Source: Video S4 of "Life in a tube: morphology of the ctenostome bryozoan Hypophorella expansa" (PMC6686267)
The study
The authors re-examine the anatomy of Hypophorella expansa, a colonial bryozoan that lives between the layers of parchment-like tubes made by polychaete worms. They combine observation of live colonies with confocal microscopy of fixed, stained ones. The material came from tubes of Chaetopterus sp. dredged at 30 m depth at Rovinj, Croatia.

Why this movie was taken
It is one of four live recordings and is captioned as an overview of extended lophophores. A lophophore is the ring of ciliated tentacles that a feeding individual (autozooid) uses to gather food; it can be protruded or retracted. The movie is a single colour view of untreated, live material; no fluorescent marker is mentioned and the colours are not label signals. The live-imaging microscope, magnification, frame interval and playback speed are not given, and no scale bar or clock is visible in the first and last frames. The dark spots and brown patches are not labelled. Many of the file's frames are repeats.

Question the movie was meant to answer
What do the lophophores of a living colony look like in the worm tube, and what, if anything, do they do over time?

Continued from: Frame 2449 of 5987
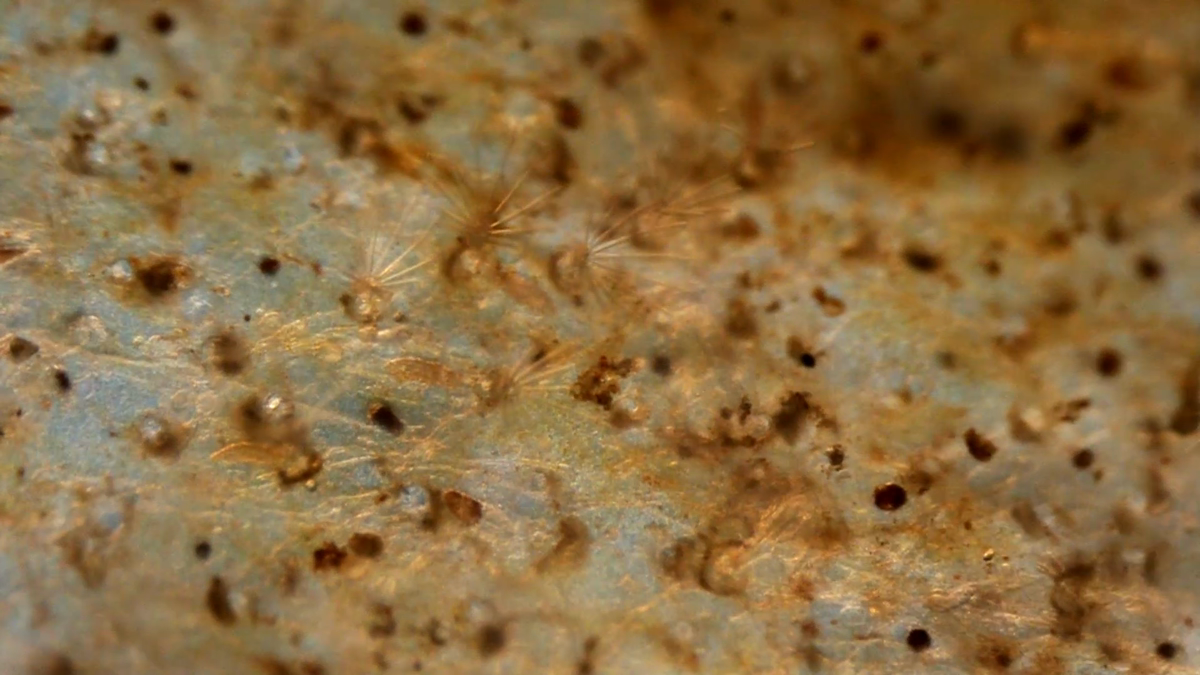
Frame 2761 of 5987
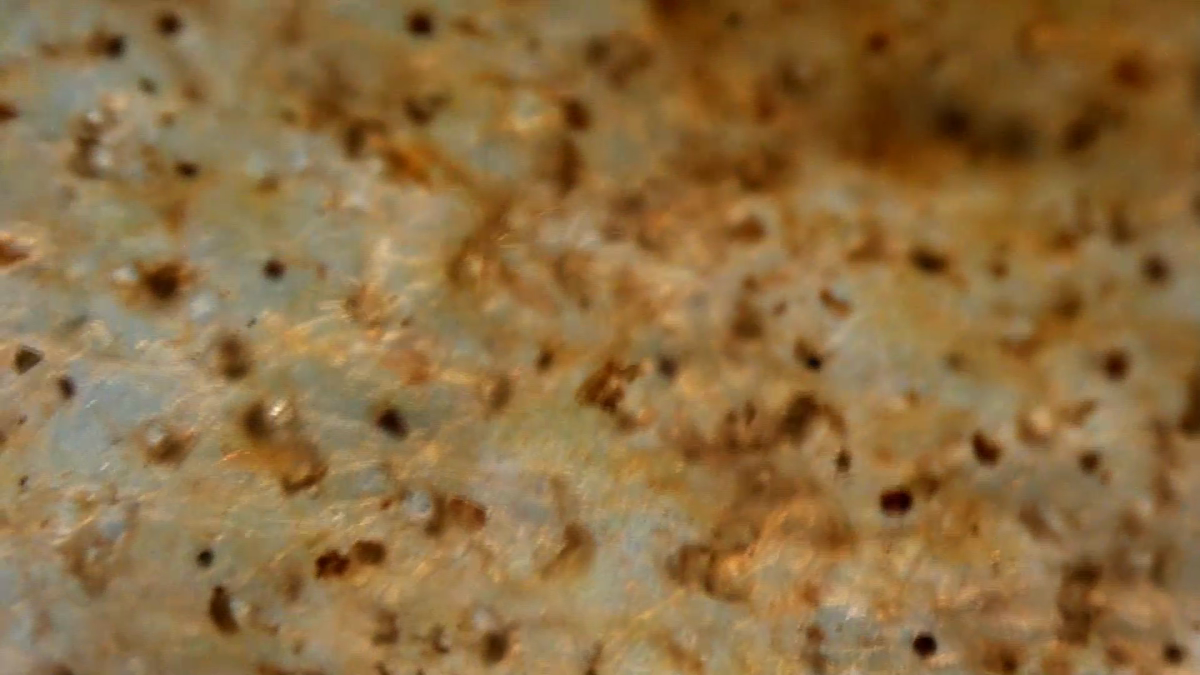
The autozooids keep their lophophores out for most of this interval, and the zooid by the brown clumps, withdrawn earlier, puts its crown out again. Its empty ring first shows a small bundle of tentacles leaning from the opening, which within about 20 frames spreads into a full radial fan and stays. Body-fluid pressure has probably everted the closed bundle before the tentacles opened.

Other zooids adjust their fans. The one on the near edge of the cluster opens its spray into a wider crown whose outer tentacles arch sideways, on an unchanged base. Beside the glinting brown body, another zooid's tentacles swing and spread. The debris nearby holds still, so tentacle and lophophore-base muscles are probably flexing these crowns while fluid pressure keeps them everted. The central crown keeps its broad spread.

At the very end the tube wall and debris blur suddenly and most tentacles disappear with them. The far-side zooid nearest the darker wall still shows faint tentacles through the blur while its neighbours show almost none, so some crowns may already be withdrawing, but loss of focus prevents a firm reading. Ciliary beating and particle capture remain unresolved.

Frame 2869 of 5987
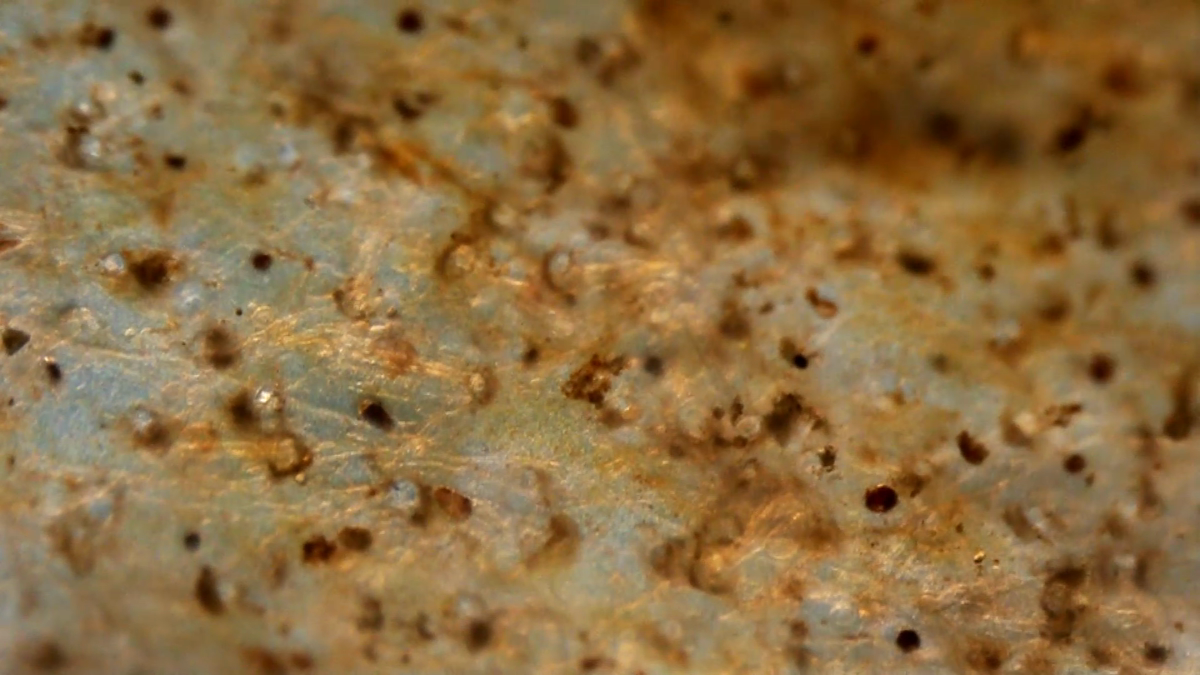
The colony withdraws its lophophores in two steps around sudden blurring of the view, the strongest retraction so far. When the wall sharpens after the first blur, the central zooid, the cluster-edge zooid, one far-side zooid and the zooid by the brown clumps have all lost their fans, leaving closed, ring-like bases; the faint brush on the farther brown body has gone too. Two zooids stay out, the one beside the glinting brown body and the far-side one nearest the dark wall.

A second blur and displacement follow, and both of these go. The far-side fan is lost, while the other is briefly seen as one tight bundle before it disappears, an intermediate stage of closing. Retractor muscles have probably pulled the polypides in. At the central base, pale strands now run back from the closed opening and the reddish body behind it has shortened from a spindle to a rounded mass, as expected if packed tentacles and a folded gut are seen through the body wall.

The tube was probably jolted twice, and mechanical disturbance commonly triggers this defence in bryozoans. Two zooids outlasted the first disturbance, so they may have felt it less or had a higher threshold; signalling between zooids cannot be separated from a shared stimulus.

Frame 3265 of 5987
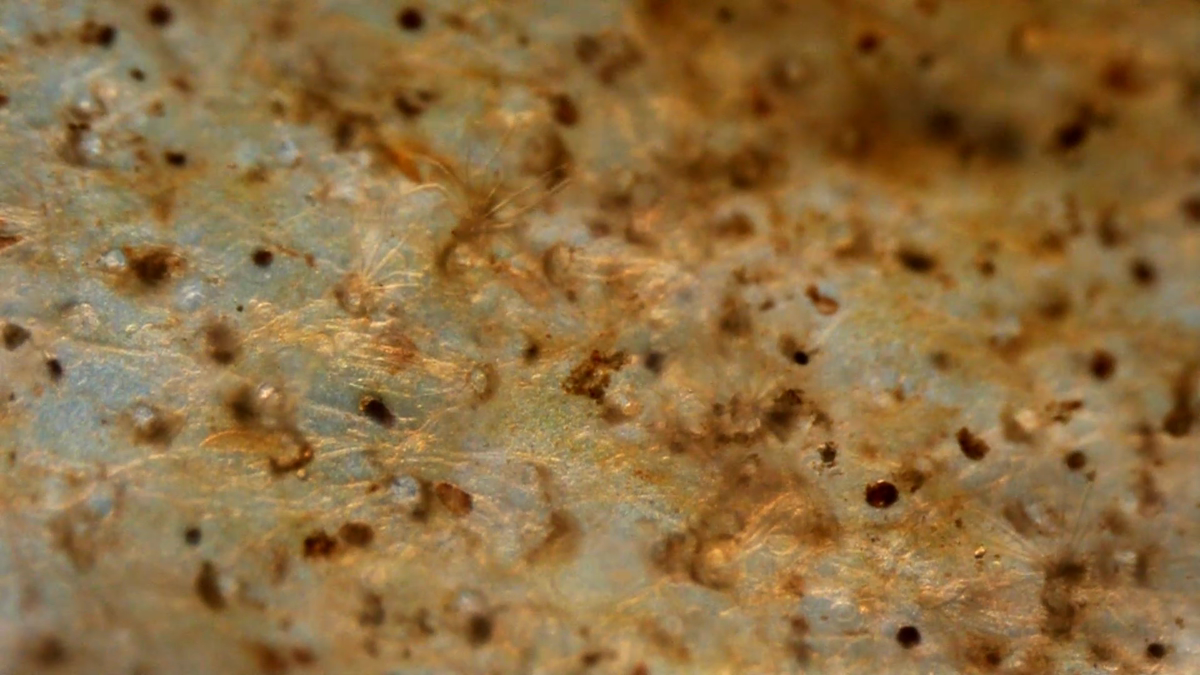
Autozooids now put their lophophores back out one after another, following the shared withdrawal. The cluster-edge zooid is first, opening a small fan from its rounded base. Almost at once the zooid beside the glinting brown body follows: a pale knob swells from its opening and lengthens into a club of closed tentacles that reaches past the small dark spot. It then loosens and swings up toward the viewer, leaving only a faint, unfocused fan that fades later. Next, the far-side zooid nearest the dark wall raises a brown column from its ring-like base, and long tentacles splay from the tip and stay out.

Faint fans also return by the brown clumps and, last, on the farther brown body. Debris and wall remain sharp, so refocusing is an unlikely cause.

The club and the column are probably everting tentacle sheaths carrying closed tentacle bundles. Body-wall muscles raise the fluid pressure that drives them out as the retractor relaxes, and the tentacles spread once clear. The staggered timing suggests each zooid recovers at its own pace. The central zooid and one far-side neighbour stay in, pale strands still running back from their closed openings, probably their packed tentacles.

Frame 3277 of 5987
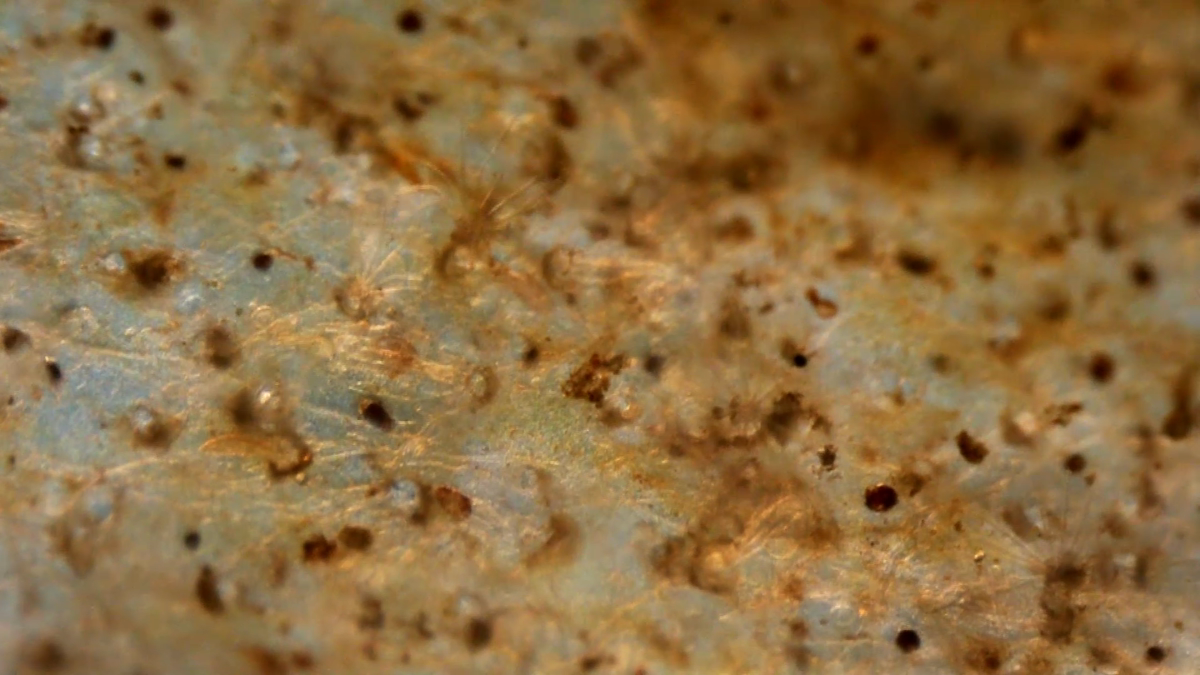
The two autozooids that recently re-everted keep their lophophores out, so eversion has settled into sustained extension and was not a brief test of the water. The one nearer the dark part of the wall still stands on its brown column, with tentacles radiating from the tip. Its long tentacles on one side look shorter or fainter, and others stand more upright, so it may have flexed them slightly. The first zooid's small fan also remains on its rounded base. The image softens a little over the same interval, so tilting out of focus could explain these differences.

The zooid by the brown body on the far side also keeps its faint fan, making it a steadier candidate for an extended crown. All three are probably holding body-fluid pressure against relaxed retractor muscles. No new eversion or withdrawal is visible, and ciliary beating and particle capture remain unresolved.

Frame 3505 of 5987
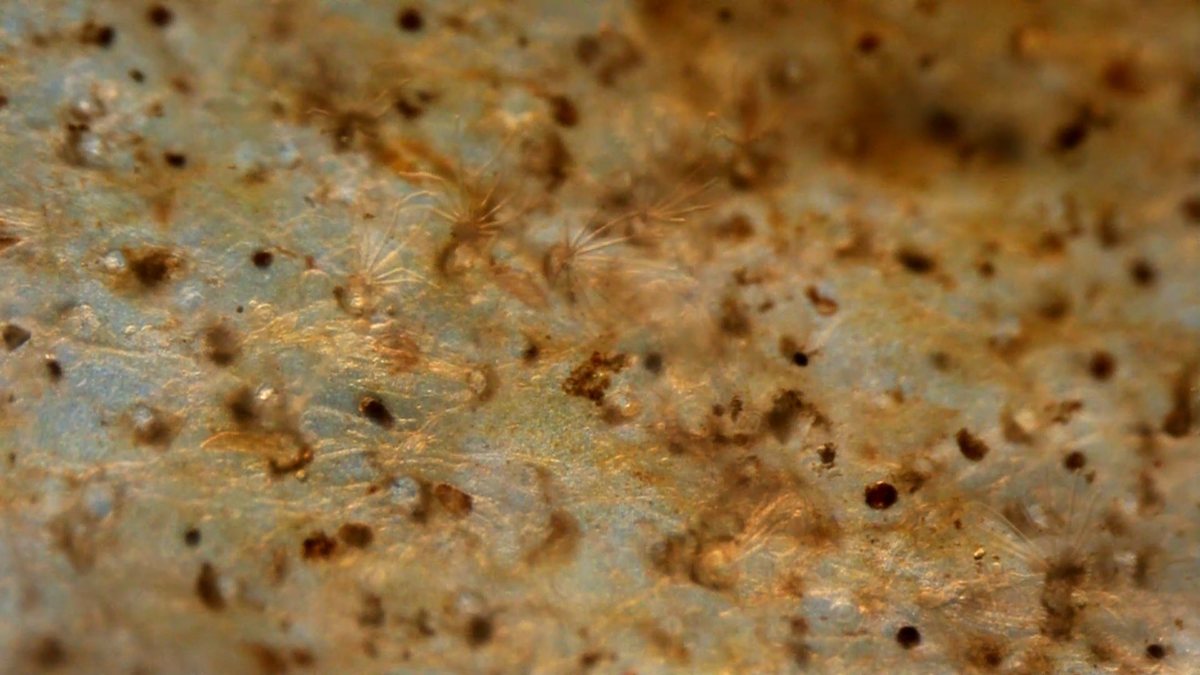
A third autozooid now opens its lophophore beside the two that re-everted, adding to the stepwise recovery in this part of the colony. Its ring-like base carries soft, pale strands to one side for as long as it is closed. The strands then fade, and distinct tentacles splay from the ring into a radiating fan that stays out. The brown clump nearby looks the same throughout, so refocusing is unlikely. The strands were probably the packed tentacles lying inside the zooid's body, which disappeared from there as fluid pressure everted them.

Its neighbour on the brown column briefly loses its spread on the facing side, with some tentacles apparently bent over toward the newcomer, then spreads again. Tentacle muscles probably flexed the crown without withdrawal; contact between the two is possible but unproven. The first zooid's fan becomes longer and fuller.

The zooid by the brown clumps does the opposite: its faint fan disappears late while the wall is sharp and its neighbours stay out, probably a withdrawal of its own. Long tentacles beyond the new crown and curled ones near the dark wall show further zooids emerging or swinging into focus. The central zooid stays in. Feeding itself remains unresolved.

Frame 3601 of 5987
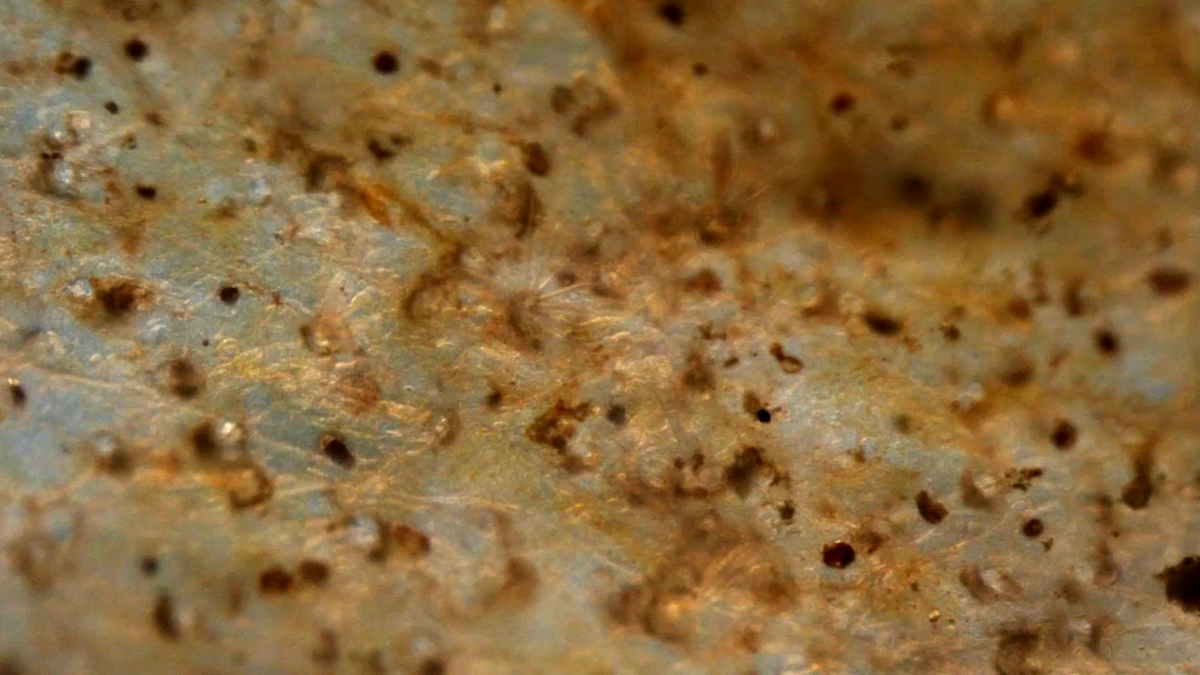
Several autozooids lose their lophophores almost together as the view jolts and softens, a second shared withdrawal. The first zooid, its neighbour on the brown column, the long-tentacled zooid beyond them and the crown on the farther brown body all lose their fans. When debris and wall sharpen, their bases remain but the tentacles do not return at once, so blur alone is unlikely. Retractor muscles have probably pulled the crowns in within a few tens of frames.

The third zooid responds less. Its fan is shorter but still present when its neighbours are already bare, becomes indistinct during further blurring, and is clear again by the end. It either only partly closed or went in late and came out quickly.

The jolt probably moved the tube and stimulated each zooid directly; in other bryozoans, mechanical disturbance triggers such withdrawal. Nervous signalling between zooids is possible but cannot be separated from this shared stimulus. Different zooids again differ in how readily they respond.

By the end a pale tuft stands on the first zooid's base, probably an early eversion. The brown column near the dark wall stays in place through the jolt, with a few fine tentacles at its foot, so this zooid may have closed only partly.

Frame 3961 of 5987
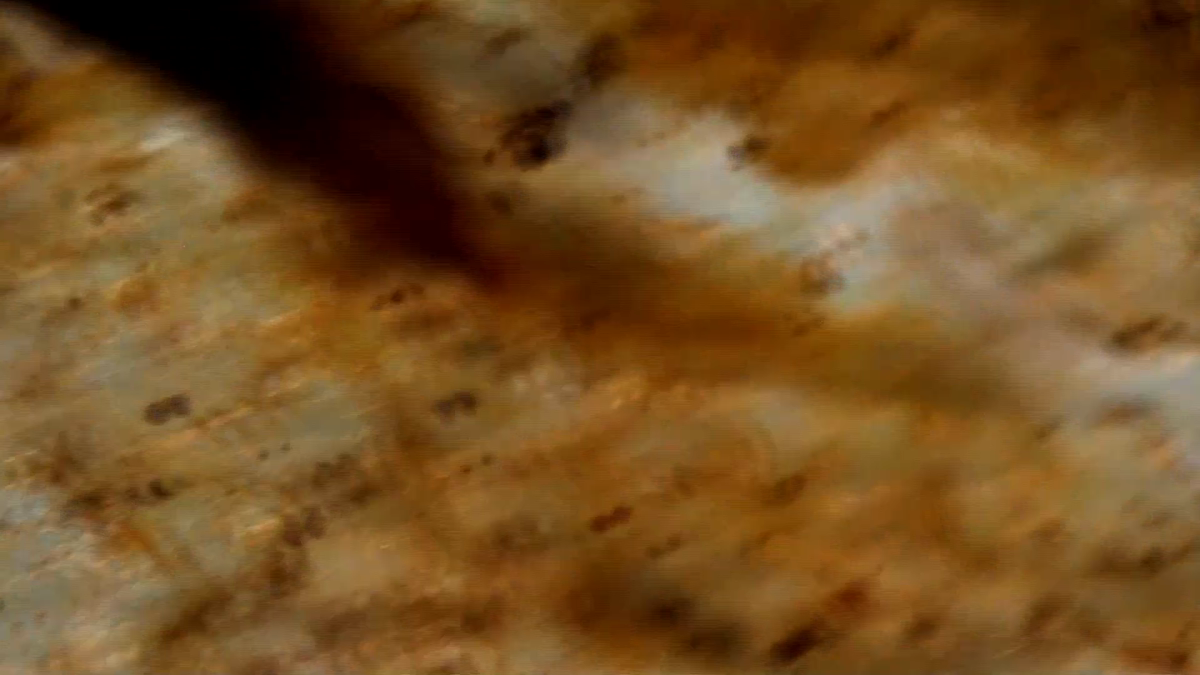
The autozooids continue their uneven recovery from the shared withdrawal, until the view is lost at the end. The third zooid keeps and lengthens its fan. The first puts tentacles out again from its rounded base and spreads them into a clear fan that becomes fainter late on. Its neighbour lifts a brown column early, tentacles spreading from the tip. Later the column is no longer seen from the side, but long, faint tentacles still cross the wall above its base, so this zooid has more likely bent toward the viewer than gone back in.

Further out, long tentacles appear above the paired brown rings, the zooid on the brown column near the dark wall spreads more of its tentacles, and the long-tentacled zooid beyond the third one comes out last. With debris still and sharp, these changes fit eversion under rising body-fluid pressure at each zooid's own pace. The central zooid and the one beside the glinting brown body show no open crown.

At the end the whole scene streaks and slides: the same dark spots and blotch move across the view and a dark, blurred band enters. The tube has been moved, so another disturbance is likely, but blur prevents judging how the crowns respond.

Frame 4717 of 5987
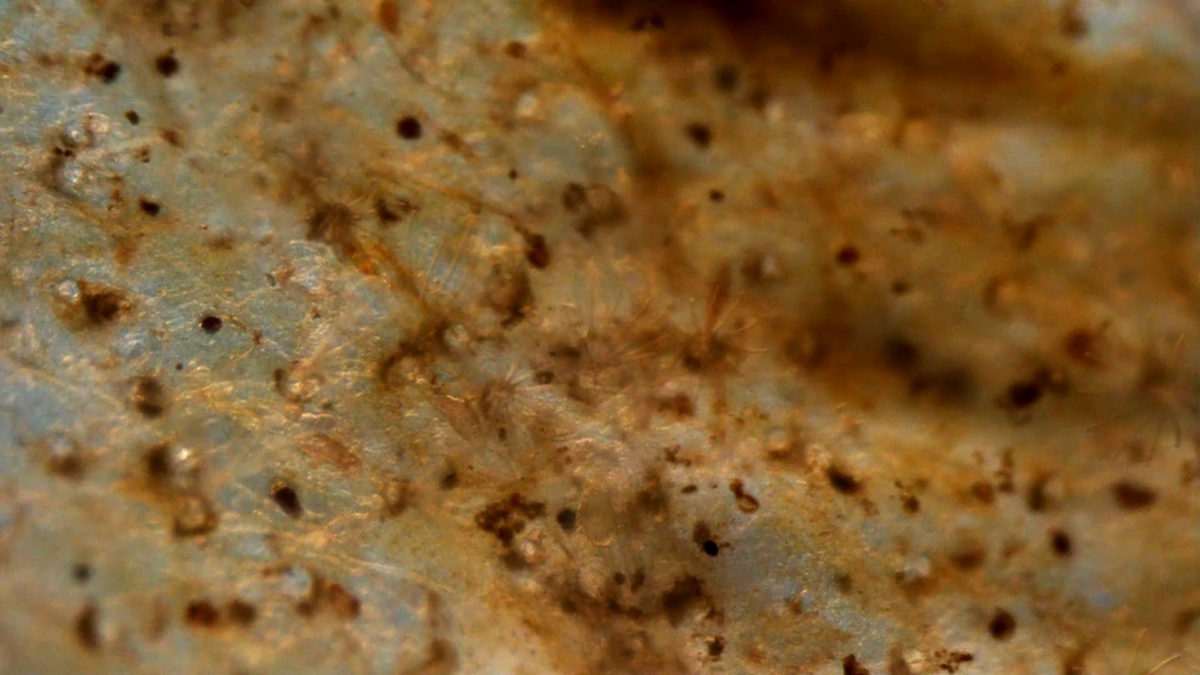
The autozooids withdraw again when the tube is moved, then put their lophophores back out one after another. The wall is the same one, shifted and turned: its dark spots, golden-brown clump and zooid bases can be matched. When it first sharpens, the third zooid, the long-tentacled zooid beyond it and the one by the paired brown rings, all open just before the shift, show only closed bases. Retractor muscles have probably pulled them in, as after the earlier jolts.

Recovery is staggered. The bristly dark form beside the thin cord puts out short curved tentacles early and is therefore a lophophore. The third zooid's pale fan opens from a one-sided brush to a more radial spread. Long, fine tentacles appear above the base of its brown-column neighbour, between the cord and a rounded brown body, and the long-tentacled zooid spreads from the brownish patch.

The central zooid, closed since the first shared withdrawal, comes out as well. A pale club slides from its opening, swings up toward the viewer and opens into a faint, unfocused fan, while the pale strands behind the opening fade and its rounded reddish body stretches back into a spindle. Tentacles and gut move together, as expected when fluid pressure protrudes the whole polypide. Feeding itself remains unresolved.

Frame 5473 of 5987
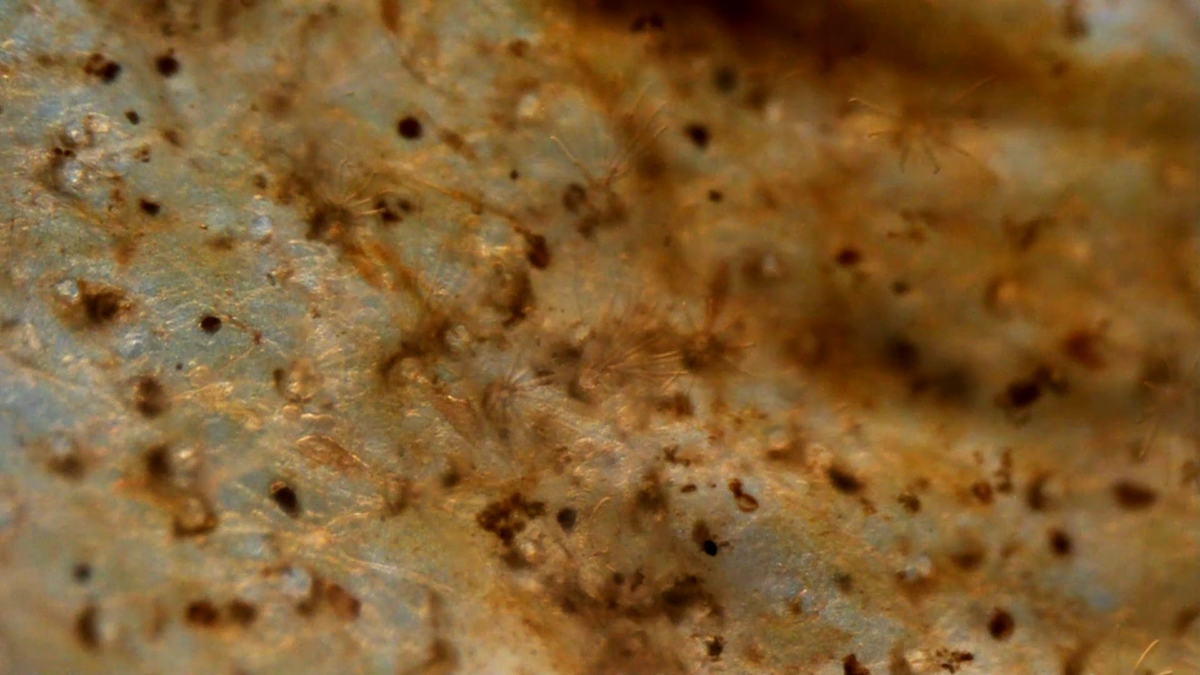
Autozooids keep coming out one by one, while one withdraws alone and returns. Beside the paired brown rings, a zooid puts out a small bundle of tentacles that spreads into an open fan within about 60 frames and stays out. Soon afterward another crown opens near the dark band, its tentacles arching widely, over about 40 frames. Both persist, so eversion under rising body-fluid pressure is more likely than refocusing.

The zooid with the long spray between the cord and the rounded brown body first swings its tentacles aside, then loses them within about 20 frames while the wall is sharp. Its ring-like base stays bare for about 70 frames. A brown column then rises from it, a fan of tentacles opens at the tip, and the crown settles back into its long, faint spray. This is a complete cycle: the retractor muscle pulls the polypide in, and fluid pressure soon pushes it out. Most neighbours stay out, which argues against the shared responses seen after the jolts.

The bristly zooid beside the cord moves its curved tentacles about. The pale fan persists, while the crown on the brownish patch gathers more of its tentacles into a sideways brush, probably by muscular flexing. Particle capture remains unresolved.

